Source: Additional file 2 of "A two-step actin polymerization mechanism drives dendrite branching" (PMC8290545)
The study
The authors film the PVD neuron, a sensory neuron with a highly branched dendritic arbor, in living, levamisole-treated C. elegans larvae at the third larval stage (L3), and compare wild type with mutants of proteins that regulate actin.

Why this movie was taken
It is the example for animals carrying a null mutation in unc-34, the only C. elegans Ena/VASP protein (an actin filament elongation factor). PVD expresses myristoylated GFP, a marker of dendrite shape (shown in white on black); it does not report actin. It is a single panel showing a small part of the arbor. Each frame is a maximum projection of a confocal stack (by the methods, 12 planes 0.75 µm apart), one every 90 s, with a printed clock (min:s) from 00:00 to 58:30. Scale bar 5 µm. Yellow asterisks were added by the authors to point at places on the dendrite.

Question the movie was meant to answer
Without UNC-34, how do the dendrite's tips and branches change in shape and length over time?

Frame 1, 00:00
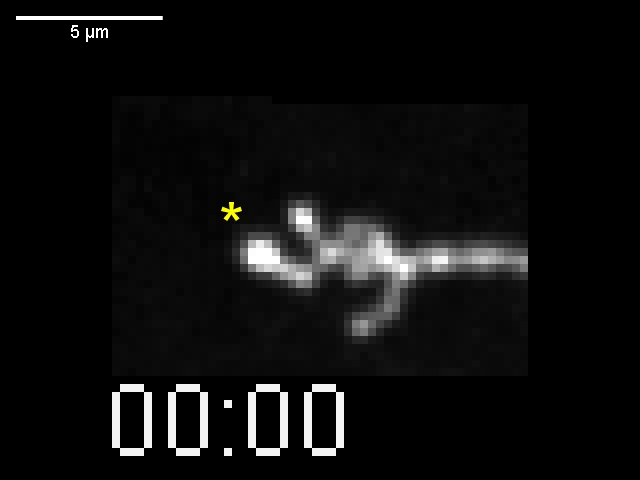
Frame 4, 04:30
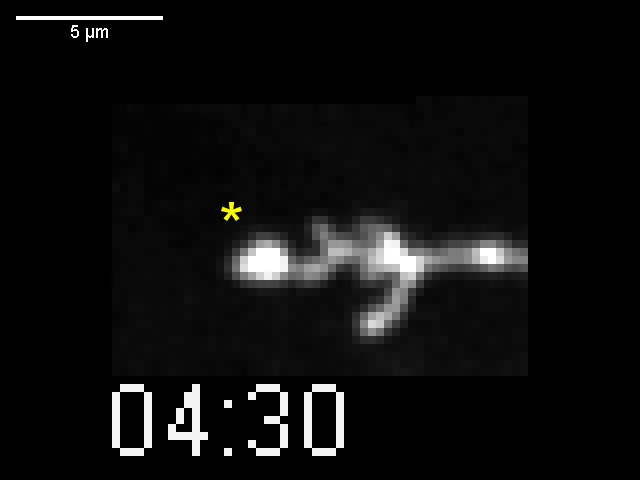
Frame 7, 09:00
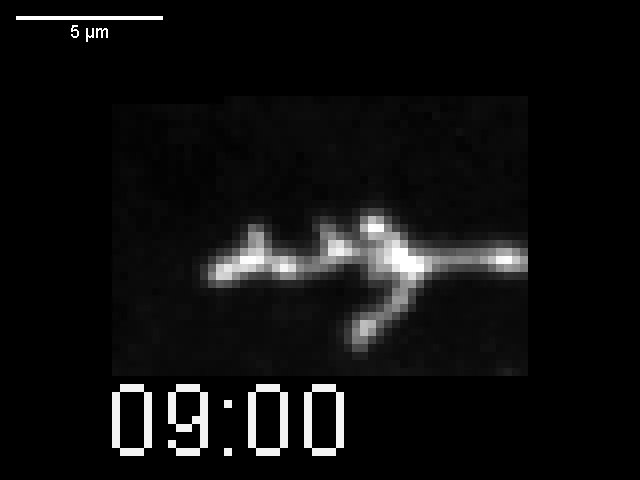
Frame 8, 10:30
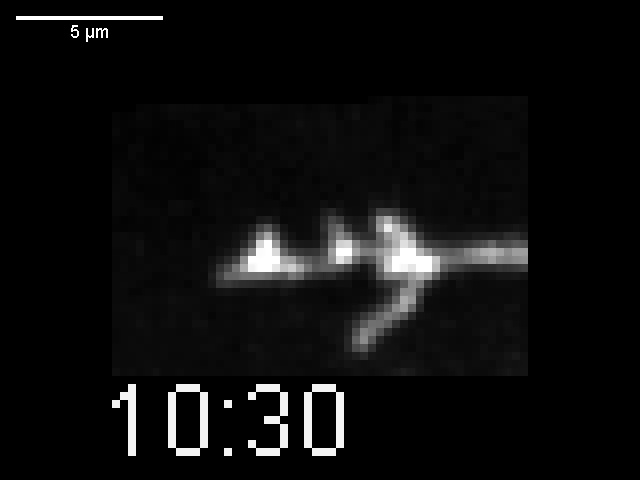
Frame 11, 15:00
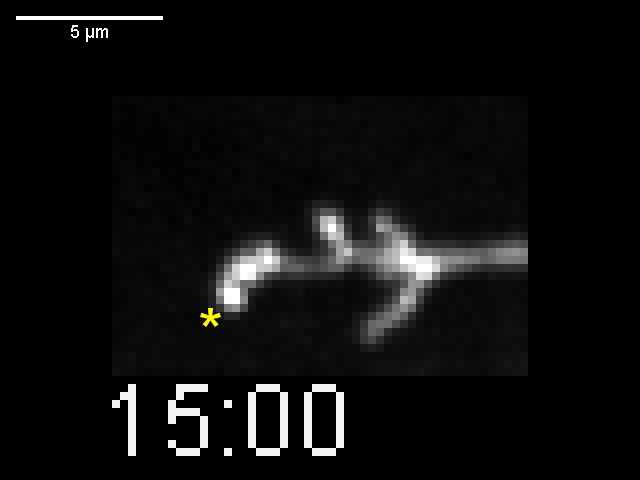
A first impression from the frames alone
Shaft swellings return at the same two distances from the branch point across the whole hour. The notes record the nearer swelling only at 37:30-40:30 and 54:00-58:30. Bright spots already sit about 1.1-1.4 µm and 2.7-3.2 µm behind the branch point at 00:00-03:00, and a faint one is at the near site at 31:30. A larger swelling occupies the far site, at the crop edge, from about 22:30 to 31:30. It is gone by 33:00 and back by 37:30. Between episodes the shaft is nearly smooth, so these are not permanent thick spots. Return to similar places fits a local anchor or trap (a cytoskeletal gap, a skin attachment, a receptor cluster or a nascent branch site) better than randomly stalling cargo. Swellings about 2 µm apart would also fit a bead-like membrane instability. The site is inferred from positions with about 0.3 µm precision, and no branch emerges.

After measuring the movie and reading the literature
Dendrite bulges flicker; two fixed sites not shown
In one filmed nerve-cell branch of a worm lacking Ena/VASP, small bright bulges come and go behind the branch point; one place may have been used two or three times late in the hour, but the claim of two fixed places over the whole hour is not supported.

The decisive tests could not be run: the outer spot is cut by the crop, there is no second unc-34 null movie among the files, and there is no actin or vesicle marker. The test for the whole-hour claim could be run and came out against it.

PVD dendrites make local swellings from which filopodia emerge; without UNC-34 the swellings remain and filopodia mostly fail. The reader proposed that swellings behind one branch point return to two places throughout the hour, as an anchor or would-be branch site might cause.

The flicker is real in this one dendrite. Registered to the branch point by two methods agreeing within 0.14 µm, spots of 1.3-2.4 times normal signal appear and go. Only the brightest also widen the shaft clearly.

Two fixed sites are not shown. Spots in frames 7-13 sit at 3.08, 2.65, 2.28 and 1.79 µm and cross the supposed gap. The inner spot moves from about 1.15 µm early to 1.6 late. The outer one, raised for about 9 frames (16-24), has no measurable centre. Positions favoured in the first half do not recur in the second (r = -0.65), and the whole-hour profile is no more peaked than shuffled data (p 0.27-0.44). Windows widened to fit hold 19 of 21 peaks but cover 57% of the range.

Some measurements point the other way. From frame 14 or 20 onward the averaged profile is more peaked than shuffled (p 0.003-0.042), near 1.4-1.6 µm; three late episodes lie within 0.33 µm (chance 0.063); and faint signal persists there. These subsets were picked afterwards and rest mainly on two bright episodes. Tests on so few episodes are weak: planted sites were detected in 13-69% of simulations. One inner site used two or three times therefore stays open.

Transient shaft spots were also clear in 2 of 5 other movies, WT and unc-115, so nothing here is shown to be due to loss of UNC-34. Unc-115 shows faint repeats that might favour recurrence, but near the ends of the trace.

Figures 1, 2, 3, 5, 6, 7 and S1 show swellings and their counts, and kymographs at single branching sites, but no map of recurrence along a shaft. Travelling and stalling actin blobs in fly dendrites and focal inflation in zebrafish axons already cover bulges that come and go. What would be new, a failed branch site that retries, I put at 0.12; its cause is untested.

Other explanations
1. One favoured near site (anchor, receptor cluster or failed branch site) in the last part of the movie. For: late peakedness p 0.003-0.042, 3 episodes within 0.33 µm, faint persistence. Against: not shared with the first half, windows chosen afterwards, 2 bright episodes, outward shift, no branch seen. About 0.2. Two fixed sites all hour: about 0.05, with the far site unmeasurable.
2. Moving bodies, which may be part of the favoured explanation. For: 3.08, 2.65, 2.28, 1.79 µm at f7, 9, 10, 13 (about 0.14 µm/min). Against: not monotonic at f8, no peak at f11; identity across 90 s gaps unproven; slower than fly actin blobs (~1.4 µm/min). About 0.35 for at least some spots (overlaps other explanations).
3. Bead-like membrane instability. For: two spots coexist in f2-3 and f26-29. Against: spacing unmeasurable with the outer spot cut; single spots are common. About 0.05.
4. Focus or depth artefact. For: stacks are unavailable and 1.3x spots are near baseline variation. Against: spots up to 2.4x beside unchanged shaft. About 0.05 for the bright ones.

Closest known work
Nearest opened: PMC8290545 (source): same swellings, with and without UNC-34; no site analysis.
PMC6168249 (opened at passages): fly F-actin blobs move both ways along shafts, stall, and 24% of stalls are followed by branching, so stalls without a branch are known. Differs: fly, actin marker.
PMC12114523 (opened at passages): zebrafish axons with traveling pearls, focal inflation and deflation, up to fourfold calibre change at one place in <2 h; constriction points sometimes recur. Differs: axons, fish.
PMC4805541 and PMC12516318: not opened, abstracts only: actin waves that widen shafts; Spire bursts at branch sites.
Left as new, if true: one shaft place repeatedly swelling without a branch in unc-34; unproven.

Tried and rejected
My first reading, that clustering was absent throughout, was narrowed: excluding f1-13 gives a significant but selected peak near 1.4-1.6 µm. First unc-115 tracing locked onto clock digits or branch in f1-7, so its 11.9% figure is dropped; retraced from the bottom: 7.9% of samples >1.3x, max 1.52. MOESM9 and WT horizontal-branch traces were broken. gex-3 MOESM5 could not serve as a swelling-free control. The higher spot fraction in the mutant (20% v 6.5% in WT) is not claimed as a genotype effect: one movie each, different dendrites and display scaling. Cannot be run: uncropped far site, z-stacks, actin, vesicle or DMA-1 markers, a second unc-34 null movie.

